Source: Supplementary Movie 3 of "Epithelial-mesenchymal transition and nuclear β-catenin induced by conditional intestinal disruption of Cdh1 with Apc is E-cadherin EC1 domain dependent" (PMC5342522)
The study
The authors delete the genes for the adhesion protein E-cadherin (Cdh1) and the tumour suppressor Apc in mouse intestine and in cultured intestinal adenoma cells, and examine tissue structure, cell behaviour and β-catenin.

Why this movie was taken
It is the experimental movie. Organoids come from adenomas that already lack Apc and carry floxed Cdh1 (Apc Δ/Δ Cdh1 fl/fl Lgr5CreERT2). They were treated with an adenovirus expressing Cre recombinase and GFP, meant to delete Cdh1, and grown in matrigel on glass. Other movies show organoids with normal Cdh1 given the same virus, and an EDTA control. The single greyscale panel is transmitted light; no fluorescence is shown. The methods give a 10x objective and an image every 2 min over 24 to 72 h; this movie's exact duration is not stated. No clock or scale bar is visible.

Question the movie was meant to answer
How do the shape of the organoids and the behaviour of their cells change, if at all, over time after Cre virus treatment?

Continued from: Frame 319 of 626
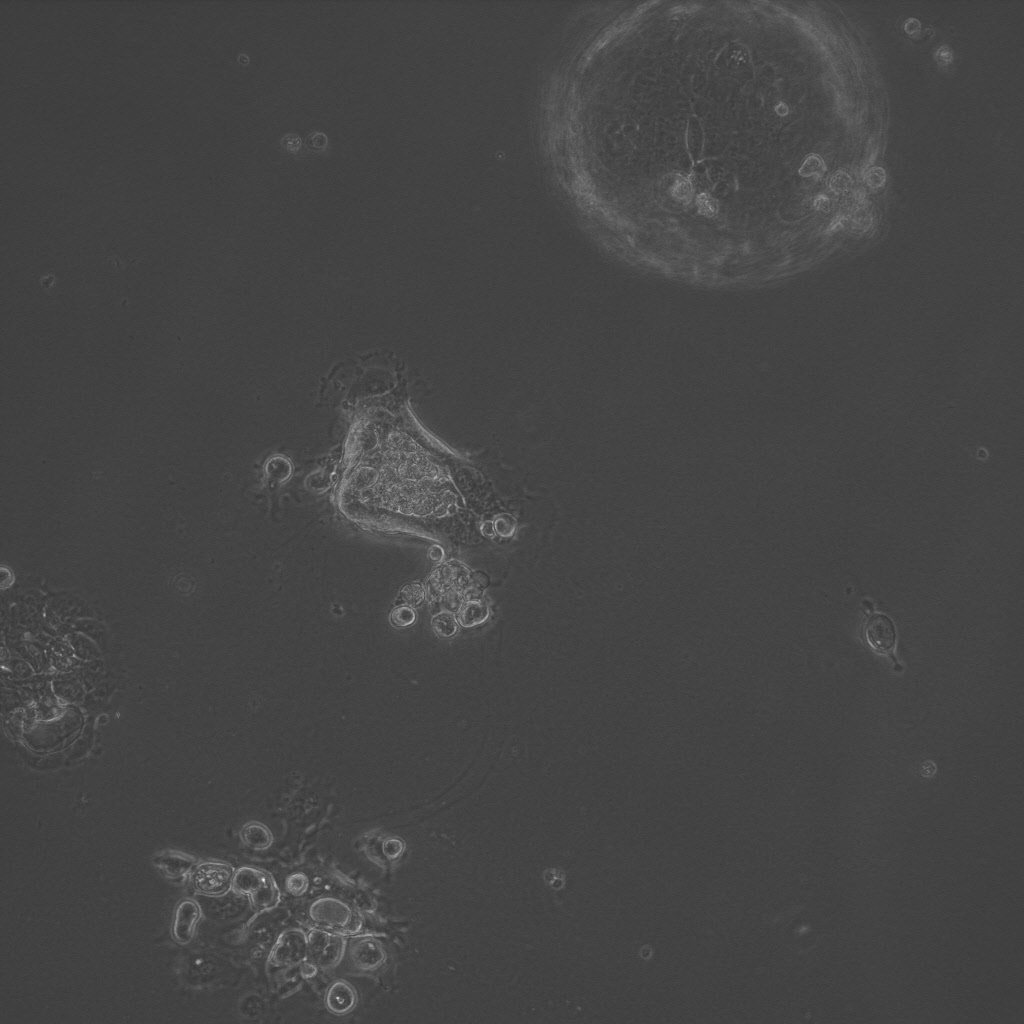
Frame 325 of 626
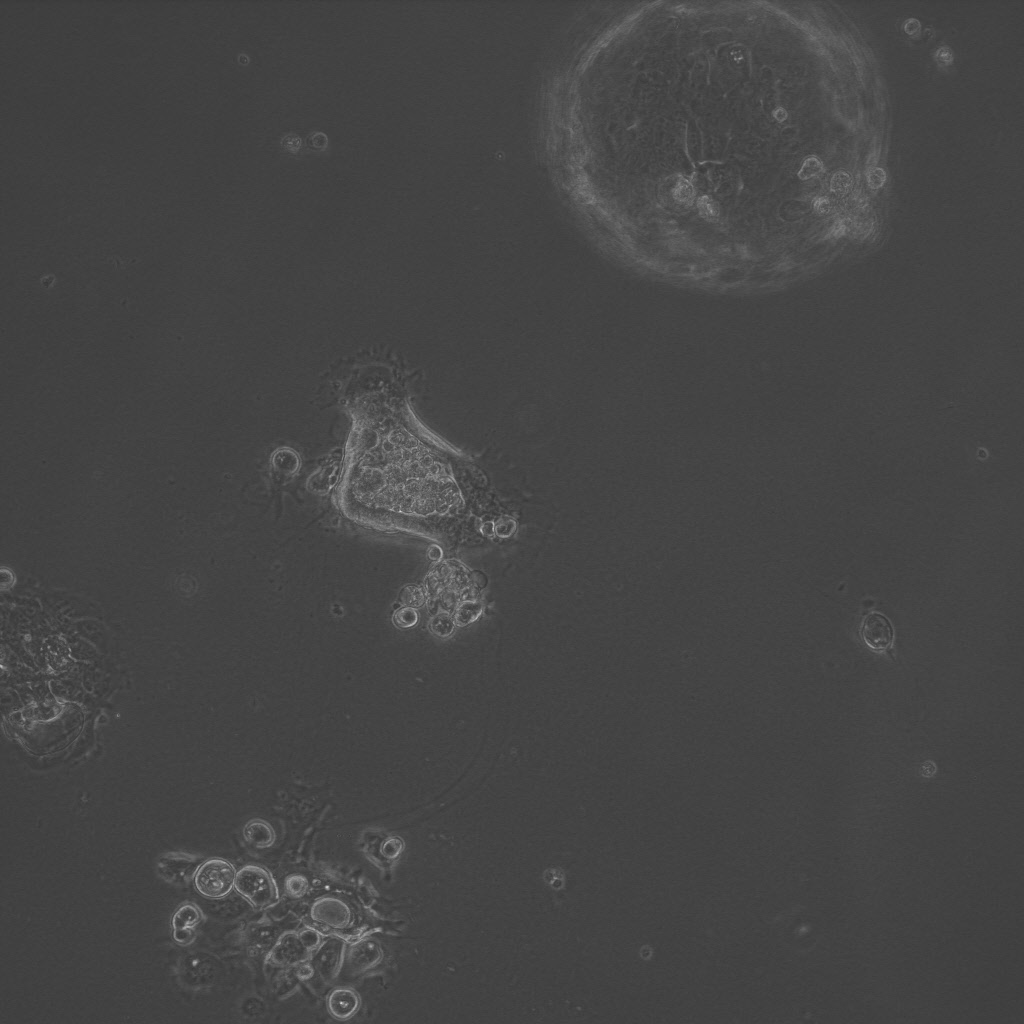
Over this short interval, single cells change shape within a few frames while both cysts hold together, so cell-shape switching is much faster than remodelling of the epithelium. The isolated distant cell shortens both processes, mostly in the last two frames, and becomes a compact oval. Its earlier polarity was therefore reversible, probably because protrusive adhesions failed and cortical actomyosin pulled the processes back.

In the loose group, the bean-shaped cell pinches into two lobes late, less than 20 min after it rounded cells would usually hold their shape in metaphase, so a cleavage furrow is likely; separate daughters are not yet visible. The granular cell changes from a box pressed against its neighbour into a sphere, and that neighbour shortens its curved tail. This fits released contact and rising cortical tension, though early mitotic rounding or swelling is possible. Cells deeper in the group lose their round outlines and stretch or flatten.

The lone cell takes a short step toward the smaller cyst. That cyst's packed interior resolves into many rounded bodies, favouring crowded cells over amorphous debris, although focus may help reveal them.

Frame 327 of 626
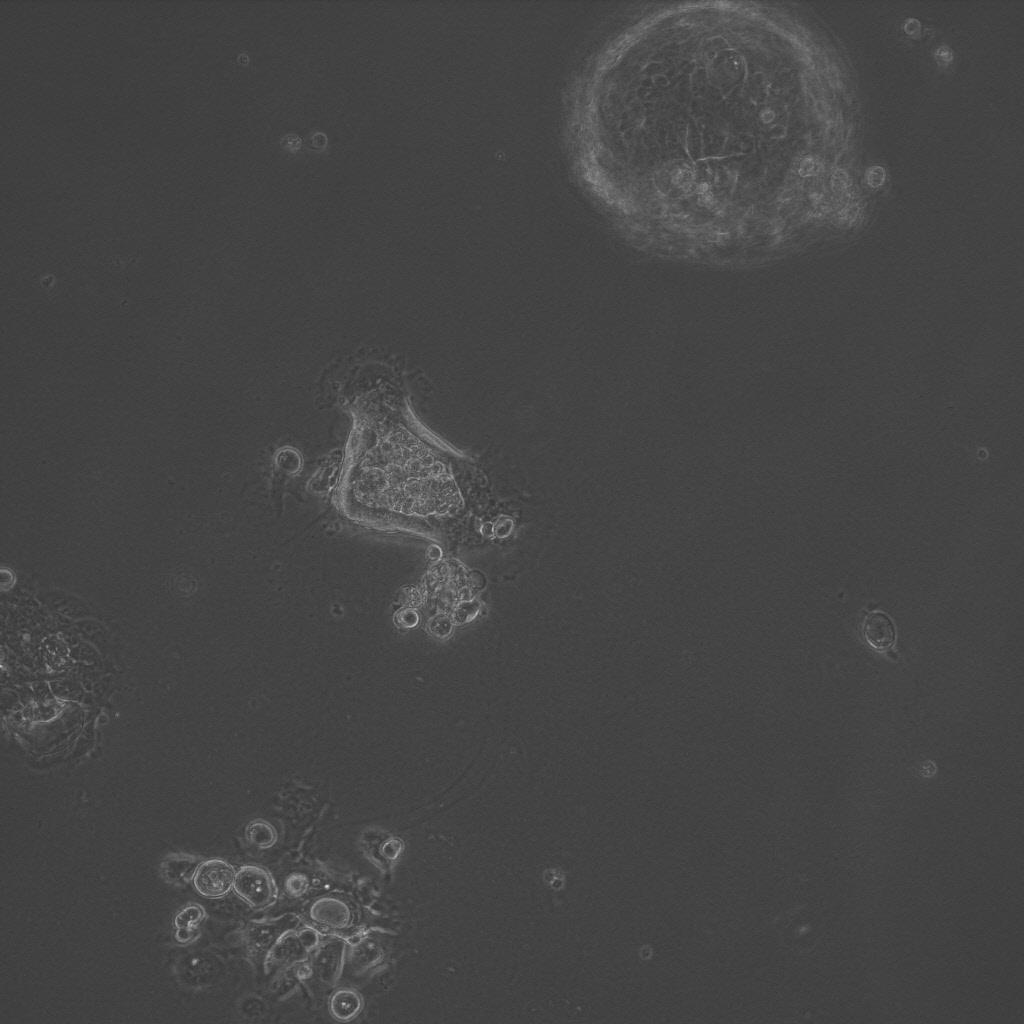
The largest cyst suddenly deflates for a second time, losing about one-seventh of its diameter within two frames. If it is roughly spherical, that is over a third of its volume, far too fast for cell loss and best explained by lumen fluid escaping through a brief breach, with the stretched wall recoiling elastically and perhaps through actomyosin. Its wall looks broader, and a crease near its centre lengthens, as expected when a taut epithelium goes slack. The outline stays continuous, so this is pressure release, not dispersal. No breach is visible, and the earlier slow refilling makes a swell-and-rupture cycle likely without requiring Cdh1 loss.

One rounded cell at the cyst's edge stays in place as the wall retreats past it, so it is probably held by matrix rather than by the epithelium. The smaller cyst and loose group barely change, arguing against a field-wide focus shift. My last note was too general: epithelial remodelling can be as abrupt as single-cell shape change when pressure is lost.

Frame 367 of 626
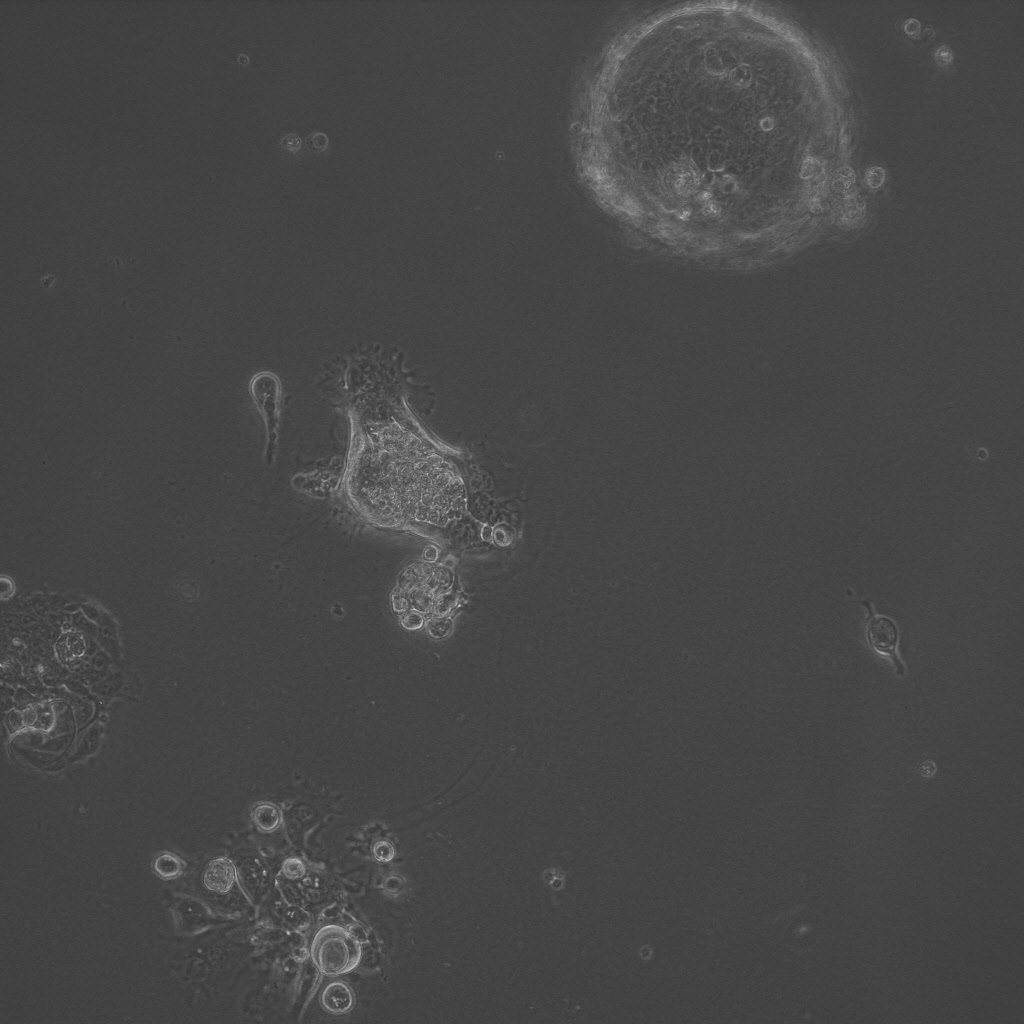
The largest cyst keeps deflating early, then slowly refills, so my last note caught only the start of the collapse. Its diameter recovers by roughly a tenth late in the interval as the crease relaxes and a cobblestone of cells shows across the wall, fitting a resealed, still cohesive epithelium.

Among single cells, rounding and spreading run in both directions. In the loose group, the two-lobed edge cell loses its cleft and respreads as one flat cell, so its furrow, if it was dividing, regressed instead of releasing two daughters. The granular cell's neighbour also flattens, while a flat cell at the outer edge rounds up. One smooth cell gains a wide envelope around an oval core, possibly a vacuole in a cell that is rounding, cell engulfment or mere overlap. The distant cell regrows both processes along its former axis, perhaps reusing old matrix tracks. The lone cell stretches into a teardrop and moves off along the smaller cyst's flank, trailing a long tail.

The cluster below that cyst compacts, and its docked visitor flattens against it, suggesting that some cell-cell adhesion remains.

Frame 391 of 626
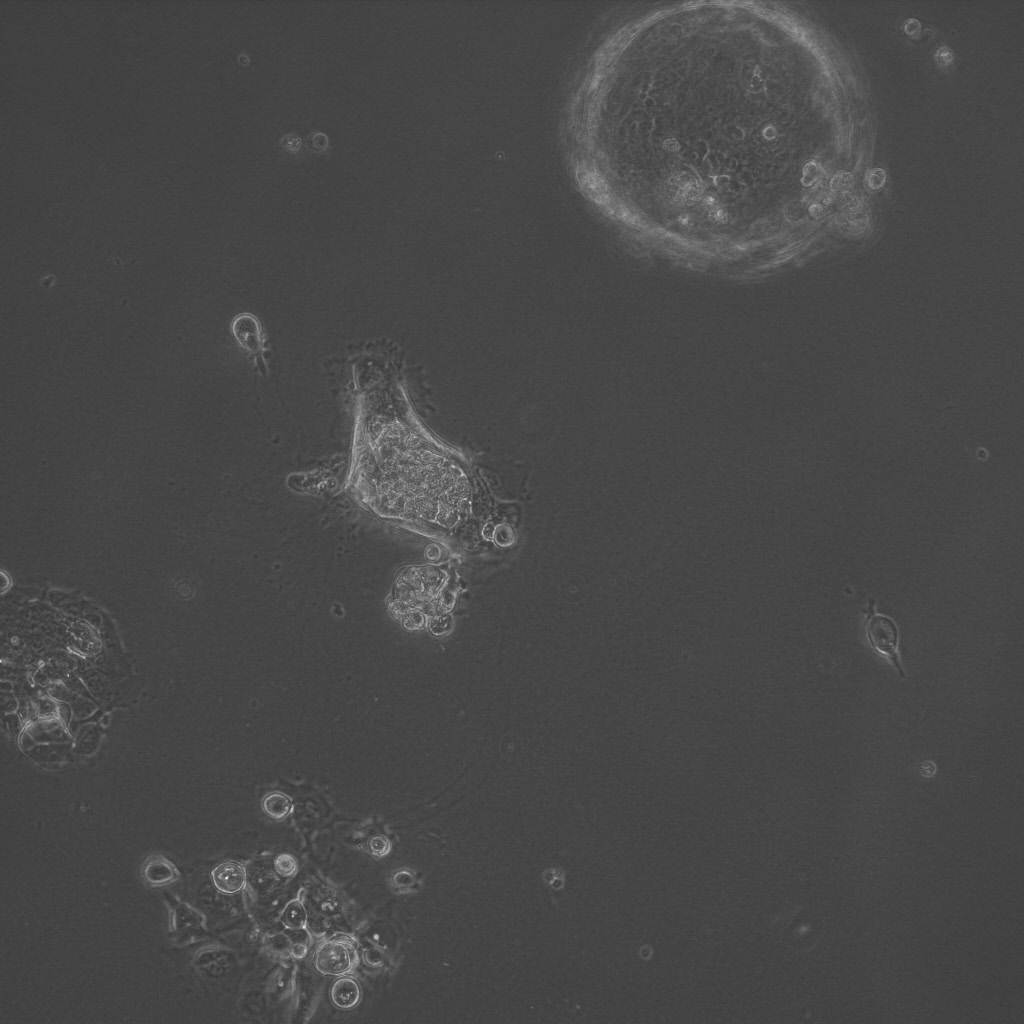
The lone cell is now migrating by repeated extension and rear release. Its long tail shortens first, leaving bits along its path; the compact body then moves on slowly with a stubby, ragged rear, veering away from the smaller cyst. This probably reflects actomyosin contraction at the rear freeing old adhesions, and it weakens the idea that the cyst attracts it.

The smaller cyst stretches between anchorages: its lower wall straightens, the corners sharpen and the peak forms a longer neck. Its packed interior shows a clearer cobblestone of cells, so tension reshapes the wall without scattering it. The largest cyst widens by about 7%, supporting continued refilling.

In the loose group, the wide envelope around the oval core disappears, leaving a granular rounded cell. That fits vacuole collapse or cells parting better than stable engulfment. In the neighbouring group, rounded bodies give way to broad, flattened outlines, probably respreading. The distant cell partly withdraws and thins its processes, so its polarity remains unstable.

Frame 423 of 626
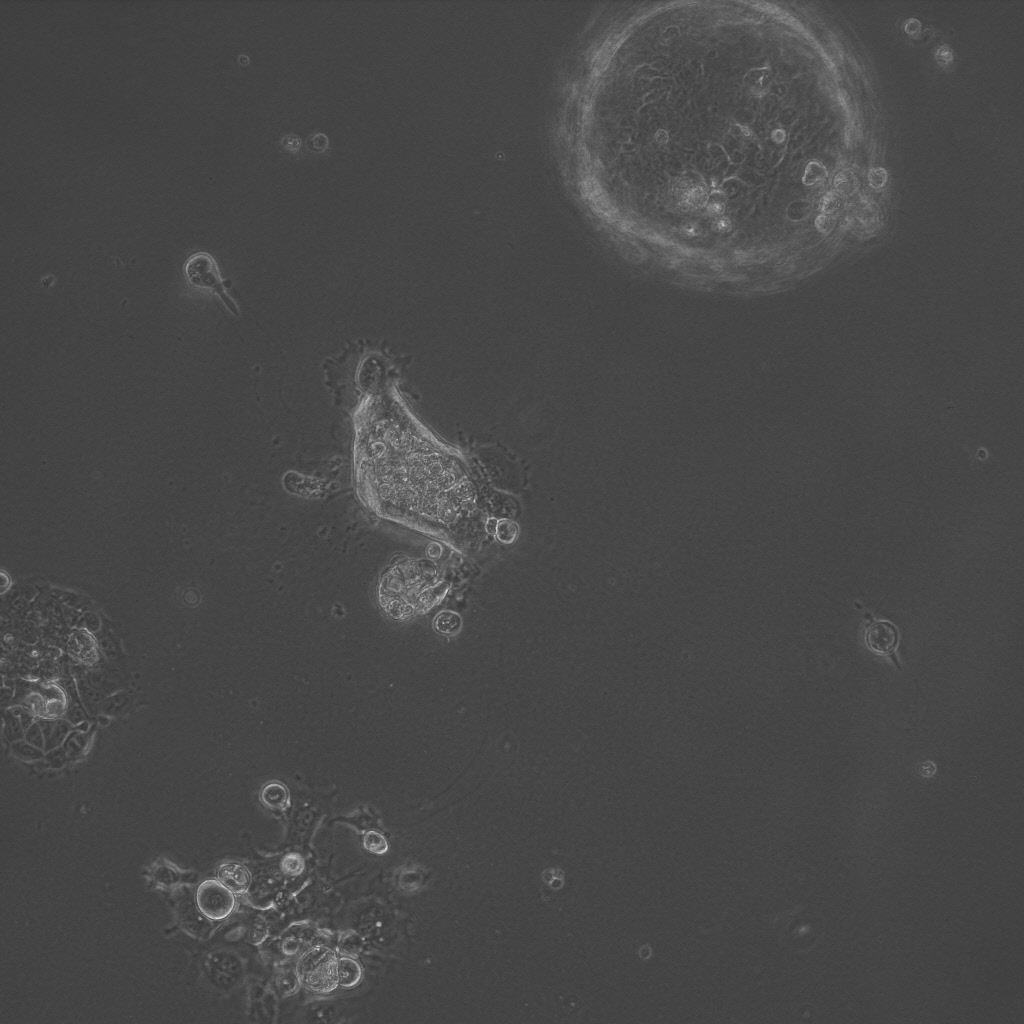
Cells in the cluster below the smaller cyst are pulling together rather than scattering. Its lumpy edge smooths into a compact ball, while one rounded cell is left just outside. Compaction usually needs adhesion plus cortical tension, so these cells probably keep E-cadherin or use another cadherin. The smaller cyst's lower flank corner pulls away from the flat body beside it and blunts, probably as an anchorage fails; its wall stays continuous.

In the loose group, a large, smooth sphere appears within a frame step late in the interval, where a flat cell had lain beside the granular round cell, and it persists. Earlier cells here rounded just as abruptly before furrowing, so mitotic rounding is the likeliest reading; its large size would suit a cell that has already failed to divide once. A swollen or injured cell remains possible. An edge cell nearby spreads as others stay round. The neighbouring group shows clearer polygonal contacts, so it is not simply dispersing.

The lone cell, led by a broad front, moves farther from the cyst. The distant cell rounds up between thin processes, through retraction or possibly early mitosis. The largest cyst widens slightly, continuing its refill.

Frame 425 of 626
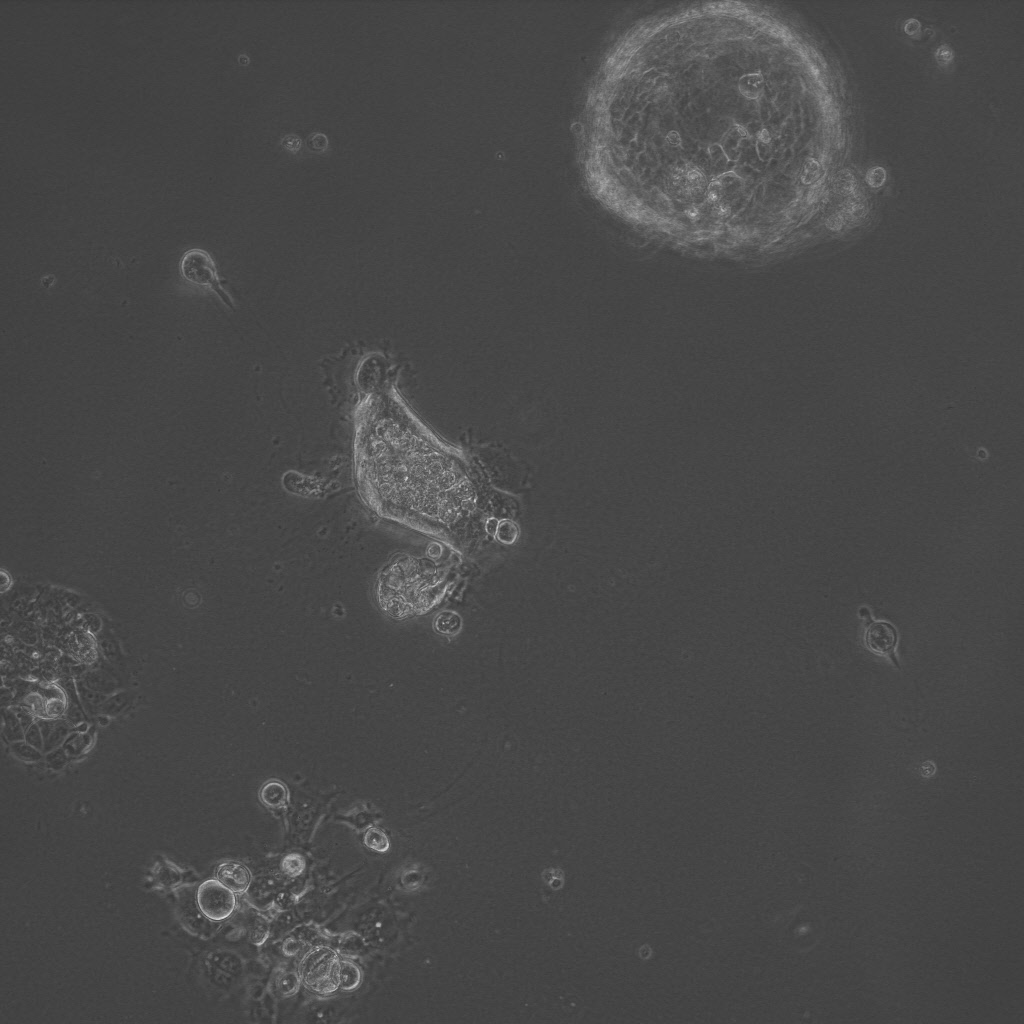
The largest cyst bursts a third time, confirming the swell-and-rupture cycle. It loses about one-eighth to one-seventh of its diameter within two frames, roughly a third of its volume if spherical. Such speed again fits lumen fluid jetting through a brief breach that is not itself visible. As stretch is released, the wall looks broader and its cobblestone of cell borders sharpens, probably because the cells recoil to become narrower and taller. The outline remains continuous, so there is no sign that the wall is losing cells.

The edge cell that stayed put last time does so again, and a small round body on the opposite side is left outside the retreating wall; both are probably held by matrix. The attached cluster blurs into a granular mass, perhaps drawn out of focus by the recoil. Elsewhere little changes, though the lone cell edges farther from the smaller cyst. Repeated refilling implies functional junctions, so this epithelium probably retains E-cadherin or compensates for its loss.

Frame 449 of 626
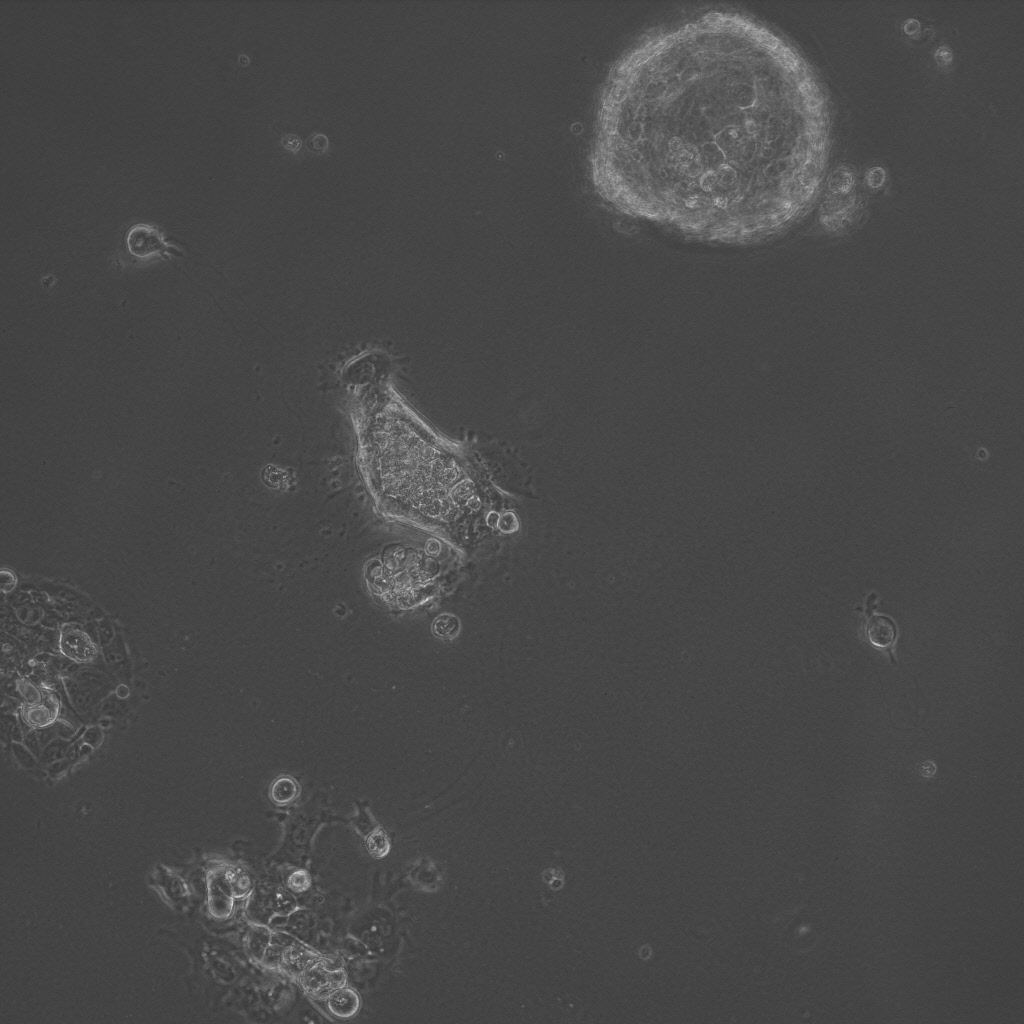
The largest cyst keeps deflating early, losing about another tenth of its diameter, then re-inflates by a few percent before shrinking again in one small, abrupt step at the end. The small regain shows that secretion has restarted, and the new drop suggests that the breach has not sealed firmly. Its wall is thick and slightly angular. The retreating wall leaves the attached cluster as a separate rounded cell and a granular clump, suggesting weak attachment.

In the loose group, the large sphere holds for about half an hour, indents, breaks into two or three lobes, then closes into one elongated body against the granular cell. Rounding, a pause and furrowing fit mitosis, and the lost clefts again suggest that division fails. Deeper cells line up in a strand with flattened contacts, which suggests that some adhesion persists.

The ball below the smaller cyst becomes mulberry-like as individual cells bulge, so its compaction was reversible. The flat body beside that cyst retracts into a small granular ball, probably through lost matrix adhesion, possibly death. The lone cell moves farther away, its tail shortening behind it.

